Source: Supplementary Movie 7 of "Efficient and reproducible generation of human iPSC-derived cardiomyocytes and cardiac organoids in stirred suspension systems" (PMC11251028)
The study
The authors differentiate human induced pluripotent stem cells (iPSCs) into cardiomyocytes in stirred suspension culture or in standard adherent monolayers, freeze and thaw the cells, and compare their structure and function.

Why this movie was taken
It shows one engineered heart tissue (EHT), a 3D strip of cardiomyocytes cast in a fibrin-type gel. This one was made from cryopreserved monolayer-differentiated cardiomyocytes (mCMs, control WTC-Cas9 line, apparently without lactate treatment) and filmed after 29 days in culture. Supplementary Movie 6 is its bioreactor-cell counterpart. EHTs are mounted on flexible posts, whose movement is tracked to calculate force. Single grayscale view, with no marker described for this movie. The methods give 30 frames per second and 37 °C for EHT recordings; the time scale of this file is not printed, and its caption mentions no pacing. Scale bar 1 mm.

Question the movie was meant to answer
Does an EHT made from mCMs move at this age, and if so how often, how far and with what time course?

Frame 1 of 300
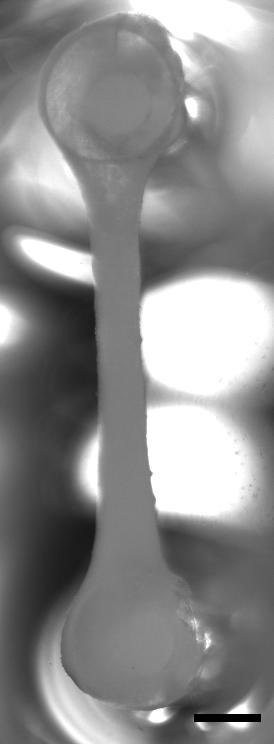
The tissue is a strip of iPSC-derived cardiomyocytes that has grown around two flexible posts, and it works like a miniature papillary muscle. In such tissues, an action potential, spontaneous in immature cells or paced, passes from cell to cell through gap junctions. Calcium enters and is released inside each cell, myosin pulls on actin in the sarcomeres, and the summed shortening bends the posts inward. As calcium is pumped away, the bent posts spring back and re-stretch the muscle, so post movement reports both force and relaxation.

After 29 days, these cryopreserved monolayer-derived cells form one continuous band, about 0.7 mm wide at mid-length, with roughly 8 mm between the centres of its rounded ends. Its slender shaft flares smoothly into a collar around each post, as expected if the cells and any accompanying stromal cells have compacted the fibrin gel and hold it under resting tension. The shaft is thick and nearly featureless in transmitted light, so sarcomeres and cell alignment cannot be judged.

One frame cannot show whether the muscle is relaxed or mid-contraction. The test is whether the post ends approach each other together, how far, and whether they return in a repeating rhythm; without stated pacing, such a rhythm would probably be spontaneous.

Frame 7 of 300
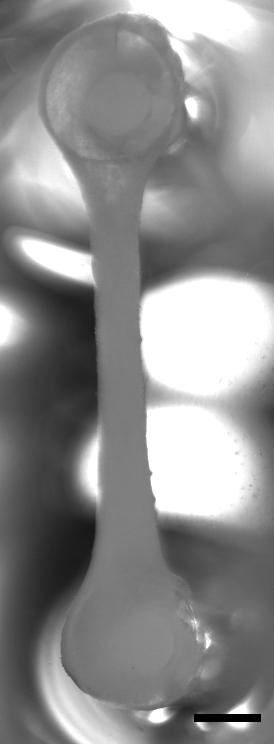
The muscle is at rest in this interval, or at least no twitch is visible: both post ends stay in place, and the edges of the shaft and collars do not move in any of the seven frames. The passive pull of the compacted, cell-filled gel is therefore balanced by the elastic push of the posts.

If the file keeps the stated 30 frames per second, this covers about 0.2 s. In other iPSC-derived EHTs at 37 °C, a twitch usually takes roughly 0.1–0.2 s to reach peak force and is then followed by relaxation. A stretch this still therefore fits diastole better than mid-contraction, with cytosolic calcium probably low and few myosin heads cycling on actin, though neither is imaged here.

It is too short to separate a pause between beats from a tissue that does not beat, or whose beats are too weak to bend the posts visibly. This length can serve as a provisional resting baseline.

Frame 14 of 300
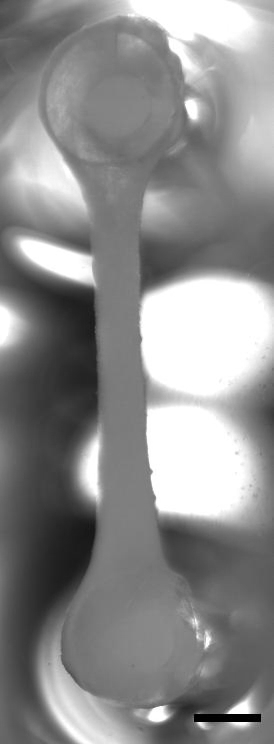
The muscle leaves its resting length and contracts: over these seven frames both post ends move inward together, so by frame 14 they are about 72 µm closer than at rest, roughly 39 µm from the upper end and 34 µm from the lower. Because the two ends travel in opposite directions, this is shortening of the tissue and not drift of the whole strip. The movement is only about 1% of the distance between the posts, so it is easily missed by eye.

Shortening starts at about frame 8 and is fastest around frames 9 to 11, at roughly 0.4 to 0.5 mm/s if the file plays at 30 frames per second. That is the time course expected when an action potential has opened L-type calcium channels, calcium has been released from the sarcoplasmic reticulum, and myosin heads are cycling on actin in many cells at once. None of these steps is imaged; the post movement reports only their mechanical sum.

Both ends start moving within about one frame of each other. This does not reveal where the beat began, since tension anywhere along a strip held at both ends pulls on both posts.

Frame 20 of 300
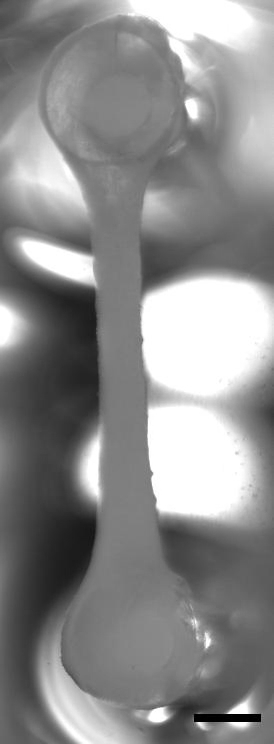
The muscle reaches peak contraction and begins to relax. The posts are closest at frame 15, about 74 µm nearer than at rest or about 0.9% of the distance between them, and by frame 20 they have sprung roughly halfway back, to about 38 µm. At 30 frames per second the main rise took about 0.23 s and the first half of relaxation about 0.17 s. Another laboratory's standard iPSC-derived EHTs, paced at 3 Hz, peaked in about 0.11 s (PMC6294072), so this rise looks slow, although pacing rate, post stiffness and the way the rise is timed all affect the comparison.

Relaxation means that calcium is probably being pumped back into the sarcoplasmic reticulum by SERCA and out of the cells by the sodium-calcium exchanger, so cross-bridges detach and the bent posts re-stretch the tissue.

As the posts recoil, the middle of the shaft bows sideways by about 15 µm while keeping its width. It bows during relaxation and not at peak tension, so it may be a strip that has shortened unevenly and loses tension before all its parts have re-lengthened, or the posts may recoil slightly off axis.

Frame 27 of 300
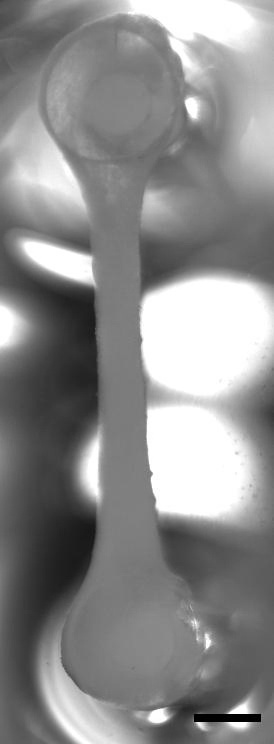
The muscle completes its relaxation: the posts push the ends apart from about 28 µm of remaining shortening to about 1 µm, so the band is back at its starting length by frame 26 or 27. Relaxation to 90% takes about 0.33 s after the peak at 30 frames per second, longer than the rise. The return slows towards the end, as expected when the last calcium is cleared and the elastic pull of the posts weakens. The sideways bow of the shaft fades to a few micrometres over the same frames, so it belongs to the beat and is not independent sway.

One full cycle is now complete, and the return to the same length answers the earlier worry about a steady contracture: the tissue can both shorten and let go fully on this scale. It does not exclude some constant resting tone beneath the beat.

Whether this was a single twitch or part of a rhythm cannot be told yet. If the tissue beats spontaneously, its cells are probably recovering excitability and drifting back towards threshold.

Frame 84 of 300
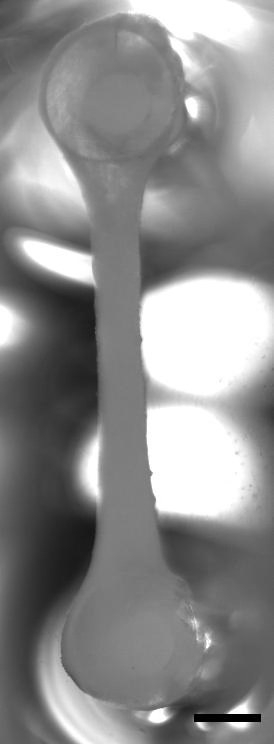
The muscle beats twice more and is resting again at frame 84. The post ends are closest at frames 41 and 68, about 72 and 75 µm nearer than at rest, and return to the same resting length each time. With the first peak at frame 15, the spacing is 26 and 27 frames, or about 0.9 s at 30 frames per second, so the tissue has a rhythm of roughly 68 beats per minute.

Each beat has the same shape: a rise of about 0.2 s, a slower fall, and a pause of about 0.2 s. Repeated beats of nearly equal size suggest that the cells are coupled well enough to act together and that each calcium release refills and recovers before the next. No pacing is stated, so the rhythm is probably spontaneous. Automaticity in these cells is well known but not fully understood, since native working ventricular and atrial muscle does not beat by itself (PMC6294072). Hidden electrical pacing cannot be excluded from the picture alone.

The unchanged resting length also shows that passive tension and post stiffness remain balanced between beats.

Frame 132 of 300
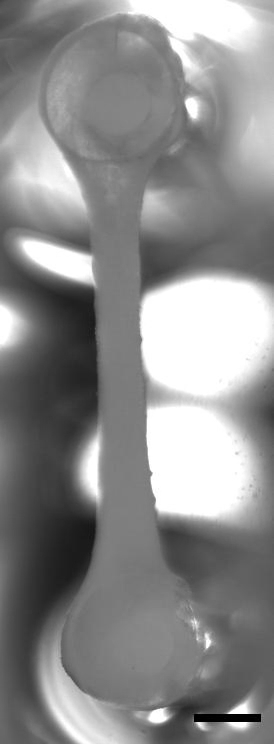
The muscle keeps the same rhythm, with its fourth and fifth contractions peaking at frames 94 and 121. The post ends approach by about 71 to 73 µm each time, and by frame 132 only about 3 µm of shortening remains, so the tissue is again essentially at rest.

At frame 125 the beat is still relaxing: the posts remain about 43 µm closer than at rest while the shaft is bowed sideways by about 20 µm. The bow grows as the posts recoil and is largest about 0.1 s after peak shortening, repeating what the first beat did. Recurrence at the same phase ties it to the contraction cycle and makes independent sway of the medium unlikely. Uneven release of tension along the strip or off-axis post recoil would both fit.

The steady amplitude argues against fatigue or failing excitation over these seconds. It also suggests that the calcium available for release is much the same from beat to beat, though calcium is not imaged.

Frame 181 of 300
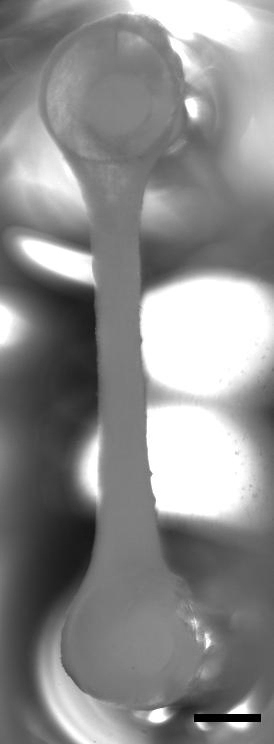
The muscle contracts twice more, peaking at frames 147 and 172, and by frame 181 it is in the last part of relaxation with about 7 µm of shortening left. Both contractions bring the posts about 69 µm closer, slightly less than the earlier beats, and the second comes only about 25 frames, or 0.83 s, after the first.

The two beats keep the same time course, with a rise of a little over 0.2 s and half-relaxation about 0.16 s after the peak, and the band still returns to its resting length between them. A small loss of amplitude without a change in resting length is more likely a change in calcium release or its recovery than a change in the passive gel or the posts. With a difference of only a few micrometres this remains tentative.

The rate drifts a little without dropped or extra beats, which fits an intrinsic pacemaker drive from the cells better than a fixed external stimulus.

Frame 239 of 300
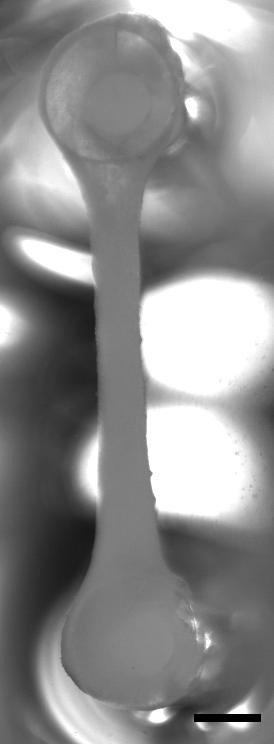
The muscle contracts at frames 197 and 225 and is resting again at frame 239. These two beats differ most so far: the first follows a short interval of about 0.82 s and draws the posts together by only about 67 µm, whereas the second follows the longest interval, about 0.95 s, and reaches about 75 µm. Peak timing and shape otherwise stay the same.

A larger beat after a longer pause is what cardiac muscle does when calcium release channels have longer to recover and the sarcoplasmic reticulum longer to refill, an effect known as mechanical restitution. The earlier beats show the same tendency, so the link is probably real, but the range of intervals is narrow and calcium is not imaged.

The pause before the larger beat lets the band settle to its full resting length. An uneven interval like this also argues that the rhythm arises in the tissue, since a fixed-rate stimulator should keep the spacing constant.

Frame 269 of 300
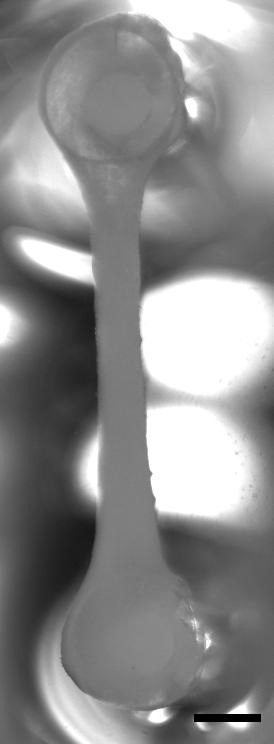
The muscle goes through one complete beat within this second. It rests until about frame 243, shortens to a peak at frame 251 with the posts about 71 µm closer, and is back within a few micrometres of resting length by about frame 262, where it stays to frame 269. At 30 frames per second this gives about 0.25 s from first movement to peak, most of the relaxation over the next third of a second, and then a pause of about a quarter of a second.

After the unusually long interval and large beat just before, spacing and amplitude have returned to their usual values. The change was therefore a brief fluctuation and not the start of slowing or strengthening. The shaft again bows sideways as the posts recoil and straightens in the pause.

The quiet parts of the cycle are ordinary diastole. Voltage and calcium are not imaged, so the upstroke of excitation itself cannot be timed from this.

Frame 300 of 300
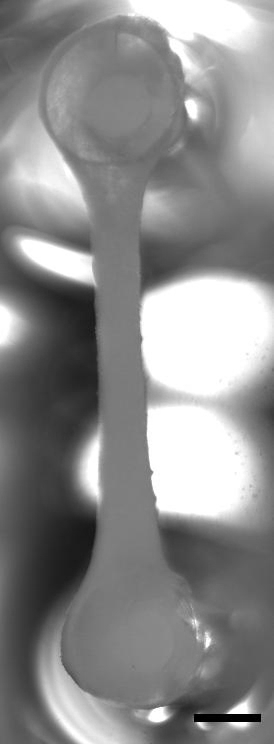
The muscle makes its eleventh full beat, peaking at frame 277 with the posts about 70 µm closer, relaxes, and begins a twelfth contraction at about frame 297. The movie therefore ends in mid-contraction: at frame 300 the ends are already about 50 µm closer than at rest, and the slight displacement of the last view is real shortening.

Over the whole 10 s at 30 frames per second, the tissue beats every 0.82 to 0.95 s, on average 0.88 s or about 69 per minute, and each beat shortens it by about 71 ± 3 µm, just under 1% of the distance between the posts. The main rise takes about 0.23 s and relaxation to 90% about 0.33 s. Amplitude and resting length show no progressive trend, so there is no sign of fatigue or creeping contracture.

These cells, frozen, thawed and kept 29 days in the strip, can thus excite, contract and relax together. The rhythm is probably spontaneous, but no pacing information accompanies the movie. Force cannot be given without the stiffness of the posts.

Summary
This EHT is a strip of iPSC-derived cardiomyocytes held between two flexible posts about 8 mm apart, with a shaft about 0.7 mm wide. It beats regularly at day 29. At rest, the pull of the compacted tissue balances the posts. In each beat both ends move inward, about 39 µm at the upper post and 34 µm at the lower, then return to the same resting length. Eleven complete beats peak at frames 15, 41, 68, 94, 121, 147, 172, 197, 225, 251 and 277, and a twelfth is rising when the movie ends. Such a cycle is expected when excitation spreads between coupled cells, releases calcium, drives sarcomere shortening and is followed by calcium removal, though only the mechanical result is imaged. The repeated full return argues against a fixed contracture, and the constant amplitude against fatigue over 10 s.

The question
Answered for movement, rate, distance and time course. At 30 frames per second the tissue beats every 0.88 s on average (0.82 to 0.95 s), about 69 per minute. Shortening is about 71 ± 3 µm, just under 1% of the distance between the posts. The rise from 10% to peak takes about 0.23 s, half-relaxation about 0.17 s and 90% relaxation about 0.33 s. The time scale is supported by the EHT in Supplementary Movie 9, whose stated 4 Hz pacing gives 7.8 frames per beat, or about 31 frames per second, if both files were made alike. The supplied kymograph samples background and does not show the beat. Force needs the post stiffness. Spontaneous beating is likely, given the uneven intervals, but absence of pacing is not stated.

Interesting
First, beats after longer intervals are larger: about 67 µm after 0.82 s and 75 µm after 0.95 s, with a correlation of 0.86 across ten intervals. This fits mechanical restitution, in which calcium release recovers with time. Confidence is moderate, as the intervals span only 0.13 s. Pacing with single early and late stimuli during calcium imaging, with and without ryanodine, would test it.

Second, the shaft bows sideways by up to about 20 µm in every beat, greatest about 0.1 s after peak shortening, while its width hardly changes. Timing makes sway in the medium unlikely. Uneven relaxation along the strip or off-axis post recoil could cause it. Tracking surface beads along the strip and both posts in three dimensions would separate these.

Third, the bioreactor-cell counterpart in Supplementary Movie 6 shortens far more, about 0.45 mm, and beats faster, about 96 per minute. The difference in movement is clear, but each movie shows one tissue and neither reveals the cause. More contractile cells, better sarcomeres, stronger calcium release or softer posts could all contribute. Paced force measurements on posts of known stiffness, followed by troponin and vimentin staining in several tissues per group, would distinguish them.

